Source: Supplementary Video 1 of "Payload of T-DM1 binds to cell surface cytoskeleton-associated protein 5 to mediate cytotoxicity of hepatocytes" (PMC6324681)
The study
The authors use cultured cells and mice to ask how T-DM1, an antibody-drug conjugate made of the anti-HER2 antibody trastuzumab linked to the microtubule-targeting toxin DM1, affects liver cells.

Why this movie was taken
It is one of a set of five live recordings of THLE2 human hepatocytes given no drug, trastuzumab, brentuximab vedotin, T-DM1 or α-CD22-DM1. This one should be the no-drug condition. Cells were kept at 37°C for 45 min, rhodamine-conjugated wheat germ agglutinin (WGA, red) was added for 15 min, and cells were washed twice before filming on a Leica SP8 microscope. Single panel; 16 frames over a stated 30 min, so about 2 min apart if evenly spaced. No clock or scale bar is printed. The black slanted borders are not explained.

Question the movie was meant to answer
What do the shape and outline of hepatocytes do over 30 min without drug, for comparison with the treated cells?

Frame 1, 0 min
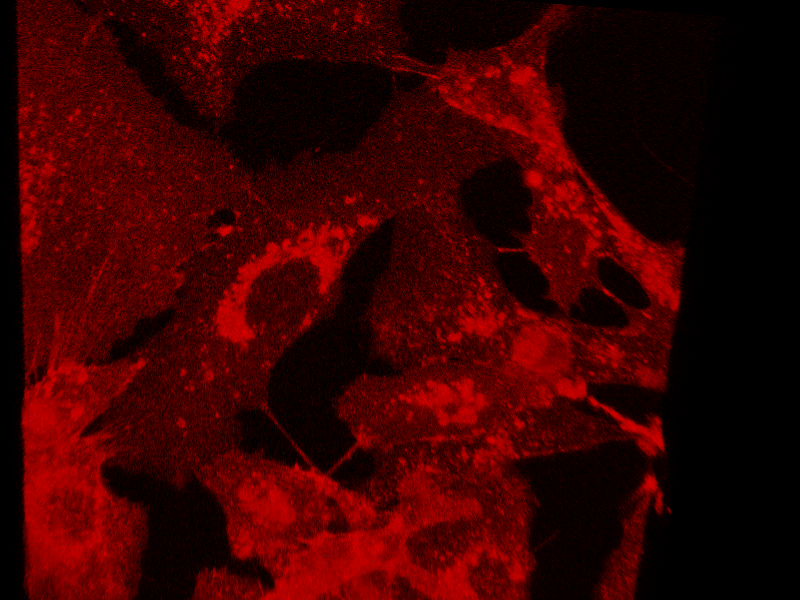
These THLE2 cells, an immortalised human hepatocyte line, are well spread, attached to the dish and partly joined into a sheet. WGA binds sialic acid and N-acetylglucosamine on surface glycoproteins and glycolipids, so it traces the plasma membrane and whatever membrane the cells have internalised; it does not report HER2 or microtubules. Broad, faintly stained lamellae fit thin, flattened cells, while the brighter, crowded cells are probably thicker or overlapping. The central cell has a dark oval nucleus partly encircled by a dense arc of WGA-positive vesicles. Because labelling was done at 37°C, these are probably endosomes, with possible delivery toward lysosomes or the Golgi region.

The cells leave smooth-edged, cell-free gaps between them, some crossed by thin, straight membrane strands. These could be retraction fibres or intercellular bridges, and their straightness suggests tension. I see no obvious widespread rounding or blebbing, though one compact, bright round body on the right could be a rounded cell or a thick cell region.

Adhesion, actomyosin tension and microtubules normally balance to hold this shape. DM1 blocks microtubule assembly, so the treated movies ask whether that balance fails. This presumably drug-free recording should show how much the edges, strands and vesicles move anyway.

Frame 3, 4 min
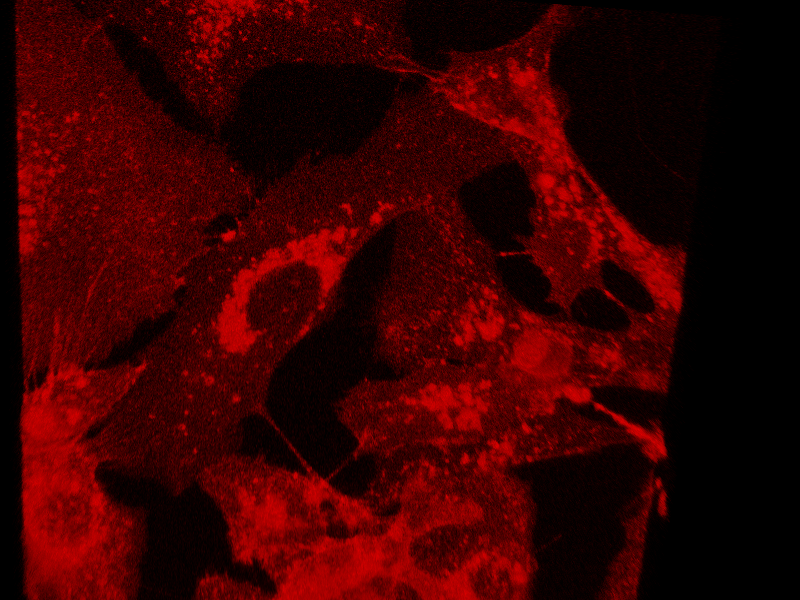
The central cell is already losing contact with the large flat cell on the left, although both stay spread. At 0 min a continuous thin lamella separates the large gap above the central nucleus from a small hole in this contact. By 2 to 4 min the gap sends a narrow cleft toward the hole, crossed by fine WGA-positive threads, and the hole enlarges. The threads are probably retraction fibres held by remaining adhesions while contractile cortex draws the two margins apart. A compact WGA-rich patch sits on the central cell's margin beside the hole.

The two strands meeting at the lower cell margin stay attached and nearly straight, so they probably bear tension. The shorter one thins, and the small gap beneath it grows by about a third and rounds up, which suggests local edge retraction.

The central nucleus and its WGA-positive vesicle arc hold their place. Vesicle clusters in the cells across the pocket rearrange, which fits endosomes moving, probably along microtubules, though frames 2 min apart cannot follow single vesicles. The compact round body on the right neither spreads nor blebs. Local contact loss therefore belongs to the baseline of these presumably untreated cells.

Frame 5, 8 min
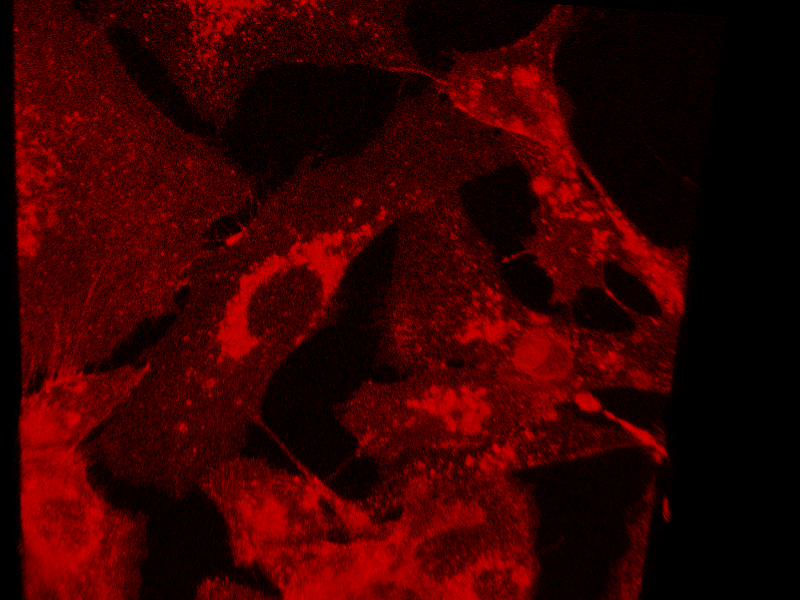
The central cell is letting go of two neighbours while its body stays spread. On the side of the large flat cell, the cleft reaches the small hole by 8 min, leaving only a few fine WGA-positive threads across it. As this contact opens, the WGA-rich patch on the central cell's margin lengthens to nearly twice its 4 min length, so it is probably membrane or a fold being stretched along the edge. At the lower left, the gap under the central cell extends up its contact with the bright neighbour by 6 and 8 min until it nearly meets the slit above. Actomyosin contraction on weak or turning-over adhesions probably drives both, although the neighbours may also withdraw.

The longer strand stays straight, but its anchor on the central cell shifts and the strand sweeps toward the lower cell, shrinking the gap behind it by about a third since 4 min. The shorter strand is fainter yet in place. On the right, the swollen tip of a thin process comes free of the neighbouring cell.

The perinuclear vesicle arc persists while small vesicle groups rearrange. I see no blebbing or general rounding.

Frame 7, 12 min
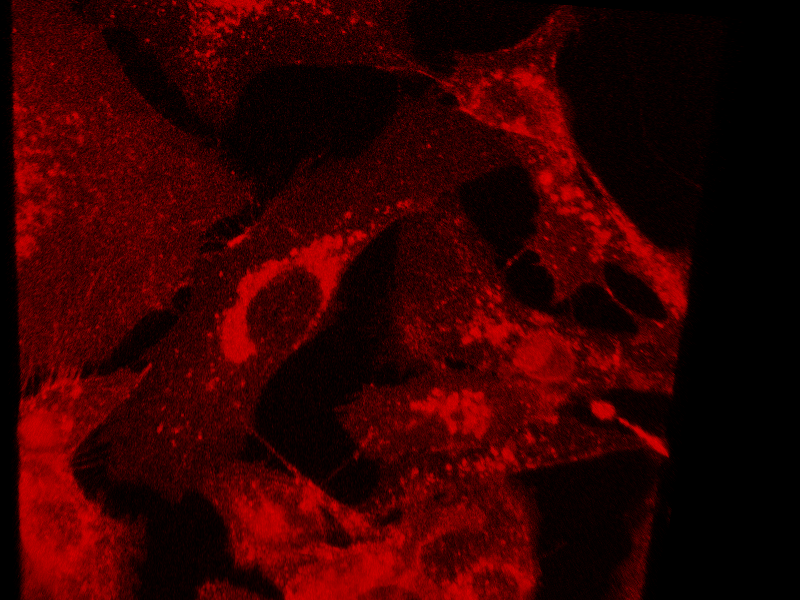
The central cell continues to give up ground at its lower-left corner. Its thin margin withdraws from the brighter neighbour, and between 8 and 12 min the widening gap becomes spanned by a fan of fine, parallel WGA-positive threads. They are probably retraction fibres, membrane tubes left where adhesions hold while contractile cortex pulls the rest of the edge inward. The opposite margin also recedes slightly, so this part of the cell narrows, while the nucleus and its vesicle arc keep their place. Both strands stay attached, but the longer one swings closer to the lower cell and the gap behind it shrinks by nearly half, as if the strand were zippering onto that cell's margin. This supports local adhesion turnover under actomyosin tension rather than general collapse.

On the right, the thin process with a swollen tip shortens toward its base. It resembles a retracting tail or protrusion gathering membrane at its end, though its parent cell lies outside the view.

Small vesicles in the central cell's lower lamella change number and position, consistent with continuing endosomal traffic. Retraction can therefore occur in these presumably untreated cells without blebbing or rounding.

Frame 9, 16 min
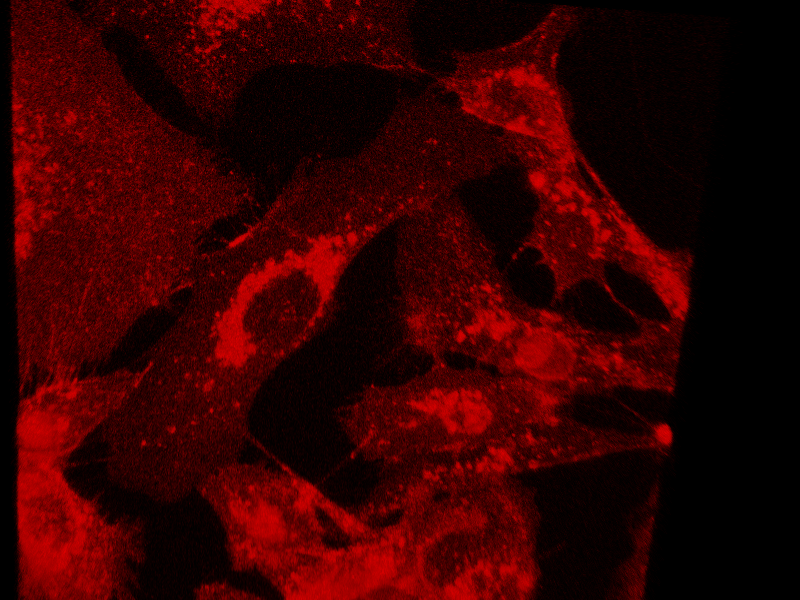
The thin process on the right has almost finished retracting. Its swollen tip moves at least twice as fast from 12 to 14 min as before and faster still from 14 to 16 min, and its shaft is lost into a compact knob at the edge of view. A fine WGA-positive thread now trails behind the tip, which supports a tail releasing its adhesions and leaving a retraction fibre. Acceleration fits tension pulling against fewer and fewer remaining adhesions.

The two cells beside the central pocket are also separating. Their contact opens on the pocket side mainly by 14 min, and a second, narrower opening farther along keeps widening to 16 min, with a narrow membrane bridge between them.

The bright lower-left cell now retracts too: its smooth free margin frays into radial WGA-positive fibres by 14 to 16 min, as expected where the edge draws back between held points. At the central cell's lower-left corner, the fan thins to a few threads, probably as some detach or break. Its nucleus and perinuclear vesicle arc keep their place and texture. The cells stay spread, without blebbing.

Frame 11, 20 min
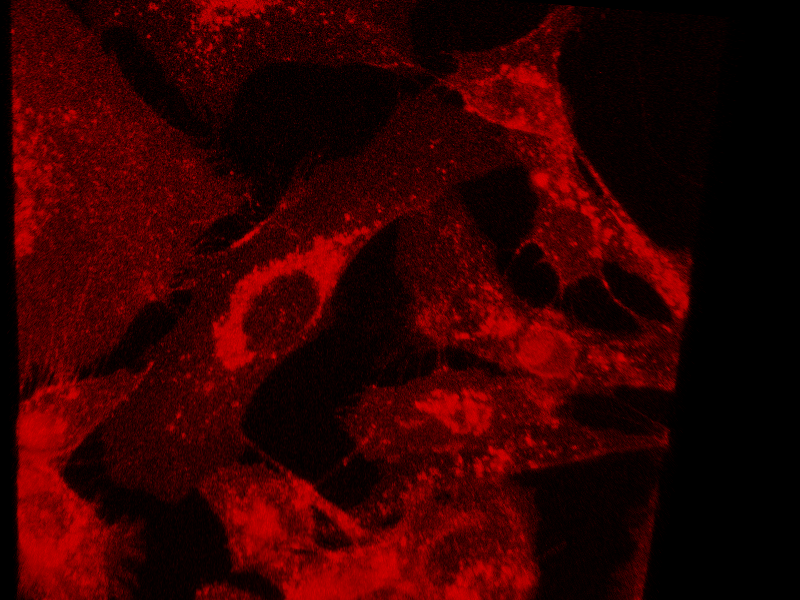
The two cells beside the central pocket have now nearly let go of each other. The membrane bridge between their two openings narrows at 18 min and is drawn into a few fine WGA-positive threads by 20 min, so the openings almost join. The bridge between two of the rounded gaps farther right thins in the same way. This supports a shared process: contractile cortex pulls cell margins apart while a few remaining adhesions draw the membrane into tethers or retraction fibres.

The swollen tip of the retracting process shrinks by 18 min and is gone by 20 min, leaving a small blunt end at the edge of view. It has probably slid out of view or been taken back into its cell, so loss of the knob does not show that it detached.

The central cell's rounded margin recedes slightly more, carrying its strand anchor with it, and both strands hold. On the shorter strand, a WGA-positive bead leaves its place by the cell edge and starts to move out along the strand, probably a membrane swelling or vesicle. The nucleus and vesicle arc persist, while scattered vesicles in the central cell's lower lamella regroup. The cells remain spread, without evident blebbing.

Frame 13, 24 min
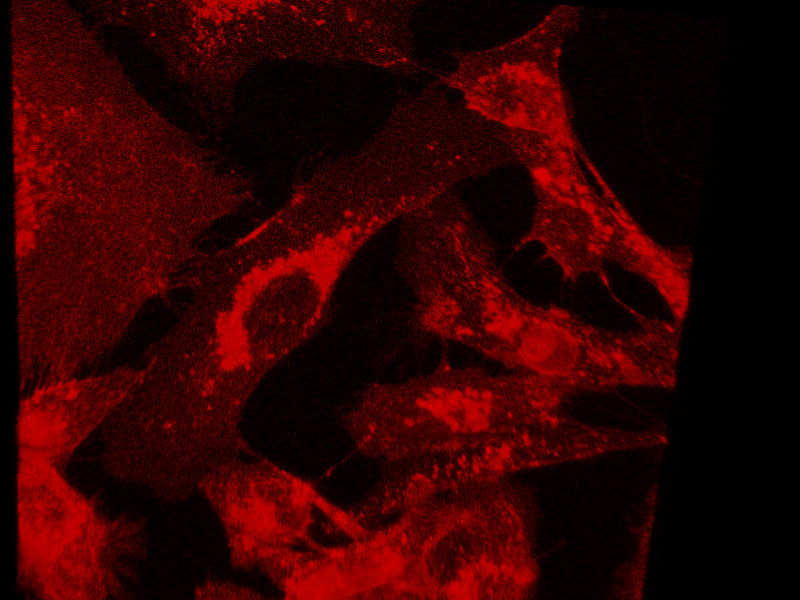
The two cells bordering the row of rounded gaps have now largely lost one of their last contacts. The membrane bridge between those gaps thins further at 22 min and by 24 min only a couple of fine WGA-positive threads cross it, so the gaps nearly run together. The upper of these cells is left with short, pointed cusps, each probably where a residual adhesion held while contractile cortex drew the margin back between them. The next strand along still holds, so contacts fail one by one.

At the top of the field, the cell bordering the large gap starts to withdraw its pointed corner from the large flat cell. The slit between them widens in a step at 22 min, and faint threads appear where the corner lay, probably retraction fibres.

On the shorter strand, the bead travels more than halfway toward the lower cell by 24 min. Beads on WGA-stained retraction fibres can be migrasomes (PMC6389894), but those grow at fibre tips and intersections, so a sliding bead may instead be a vesicle or a membrane swelling carried along the tube.

Beside the central pocket, a narrow tether with its own WGA-positive bead still joins the separating cells. In the upper of these cells, WGA-positive material lines up in a thin streak by 24 min, perhaps vesicles on a microtubule, a tubular endosome or a surface fold. The vesicle arc persists, without obvious blebbing.

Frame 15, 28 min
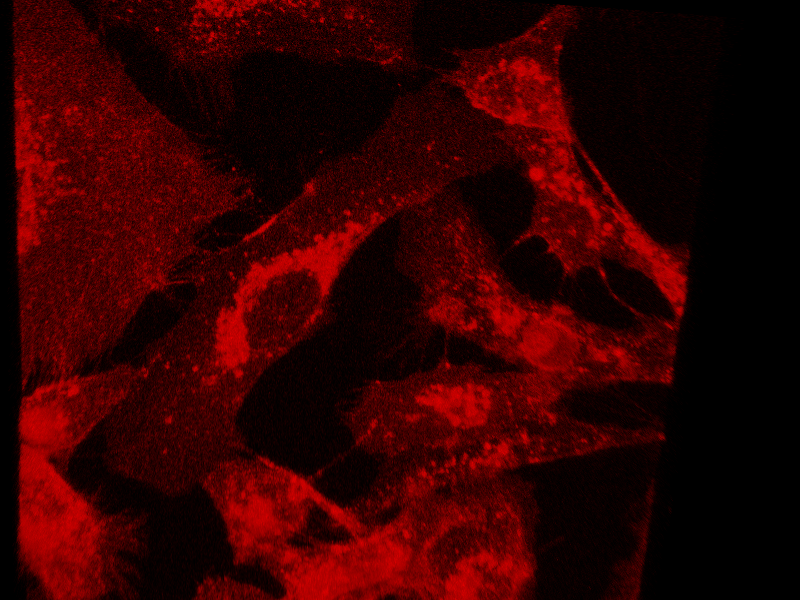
The top cell and the large flat cell on the left are losing their last thin contact, where the slit between them meets the large gap above the central cell. The top cell's faint corner lamella withdraws further by 26 to 28 min, so the two spaces largely join, and a fan of fine WGA-positive threads is left crossing where it lay. As at the central cell's corner earlier, these are probably retraction fibres left at residual adhesions while contractile cortex pulls the margin back.

The longer strand below the central pocket now lies almost along the lower cell's margin. The gap that separated them has all but closed, so the strand has probably zippered onto that cell as its anchor moved. On the shorter strand, the bead nears the lower cell.

Beside the pocket, the upper cell's thin margin recedes only a little, and its beaded tether holds. The facing cell keeps a few fine spikes at its tip, which could be short filopodia or retraction fibres; its edge barely moves, so I can't separate them.

The WGA-positive streak seen at 24 min has dispersed, which favours mobile vesicles or a tubule over a lasting fold, although focus could contribute. The central cell keeps its nucleus and vesicle arc. Cells continue to loosen contacts without evident blebbing or general rounding.

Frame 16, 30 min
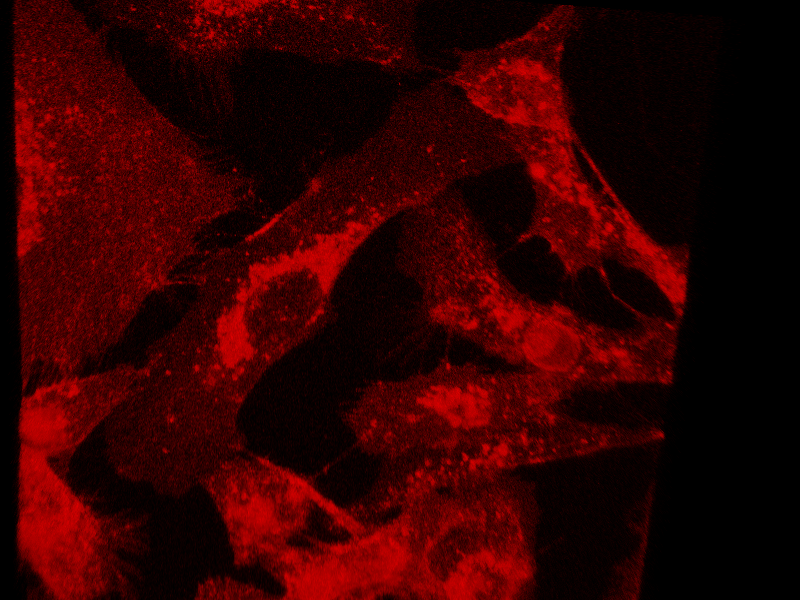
The cells pull apart only a little more in this last interval. The top cell withdraws slightly farther over its fan of threads. The large flat cell on the left and its neighbours lose a bit more contact at the lower end of the slit beside the central cell's lower lamella, where the opening extends slightly. The short strand crossing that slit's upper end now bows a little, which may mean less tension. The central cell's lower margin gains a small step, as if one stretch is still held by adhesions while the next recedes. The bead on the shorter strand moves back slightly toward the cell it came from, so its motion is not one-way. The two lone vesicles in the central cell's lower lamella barely move, while vesicles below the perinuclear arc regroup, so trafficking is uneven within one cell.

The compact body on the right keeps its size, and its rim has sharpened only gradually over the recording. It is probably a bulging, thick cell region, perhaps over a nucleus, rather than a cell that is rounding up.

Over 30 min these presumably untreated cells gradually loosen contacts but stay spread. WGA cross-linking of surface glycoproteins, washing or illumination might contribute, so retraction alone in a treated movie would be weak evidence of DM1 action.

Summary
These THLE2 hepatocytes hold their shape by balancing adhesion to the dish and neighbours against actomyosin tension, with microtubules probably supporting shape and vesicle traffic. WGA shows only the resulting surface and internalised membrane. At 0 min the cells are spread and partly joined. Contacts then fail one by one. The central cell and the large flat cell on its left part over fine threads by 4 to 8 min, and its lower-left corner withdraws over a fan of probable retraction fibres by 12 min. By 16 min a process on the right has nearly retracted, the bright lower-left cell's margin has frayed into fibres, and the cells beside the central pocket are separating; their bridge thins to threads by 20 min. The bridge between the rounded gaps is reduced to threads by 24 min, and the top cell's corner, withdrawing from 22 min, leaves another fan by 28 min. Meanwhile one long strand settles onto the lower cell's margin and the gap behind it closes. This fits local adhesion turnover under tension. The central nucleus and perinuclear vesicle arc persist to 30 min, while smaller vesicle clusters rearrange.

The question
Partly answered. Over 30 min these cells stay attached and spread, without evident blebbing or general rounding. Their outlines are not static: the cell-covered part of the field falls steadily from about 76 to 68%, as margins recede and gaps widen. Gradual contact loss is therefore part of this recording's baseline. In the companion recordings, the two that file order assigns to the DM1 conjugates (T-DM1 and α-CD22-DM1) look different in kind: cells contract, round up and bleb, leaving wide fields of fibres. The two assigned to trastuzumab and brentuximab vedotin stay mostly spread. Rounding and blebbing, not retraction alone, would thus separate DM1-treated cells from this one. The comparison rests on one field each and on inferred identities; it does not exclude that this movie is the trastuzumab one. WGA, washing or illumination could contribute to the retraction, and nothing here reports its cause.

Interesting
1. The central cell's margin along the opening beside the large flat cell carries a compact WGA-rich patch from 0 min, which nearly doubles in length by 8 min and is a thin, straight streak about three times its first length by 30 min, as the contact opens. It could be a stretched fold or a membrane-covered contractile cable. The lengthening is clear, its nature uncertain. Live F-actin and myosin markers with laser cutting would test for tension.

2. The bright lower-left cell's smooth margin becomes a fringe of fine radial fibres by 14 to 16 min and stays so. With the other withdrawing margins, this suggests several cells retract, perhaps through a shared stimulus. I am fairly sure of the fringe, but not of the cause. Varying WGA dose and light, filming unlabelled cells and inhibiting ROCK would separate stimulus from contractility.

3. A WGA-positive bead slides along the shorter strand between two cells from about 18 to 28 min, then steps back. It may be a vesicle or membrane swelling in a tube, or a migrasome, which WGA also labels (PMC6389894). The movement is clear, identity is a guess. Tetraspanin-4, tubulin and F-actin markers would test it, and show whether the strand is a retraction fibre or an intercellular bridge.

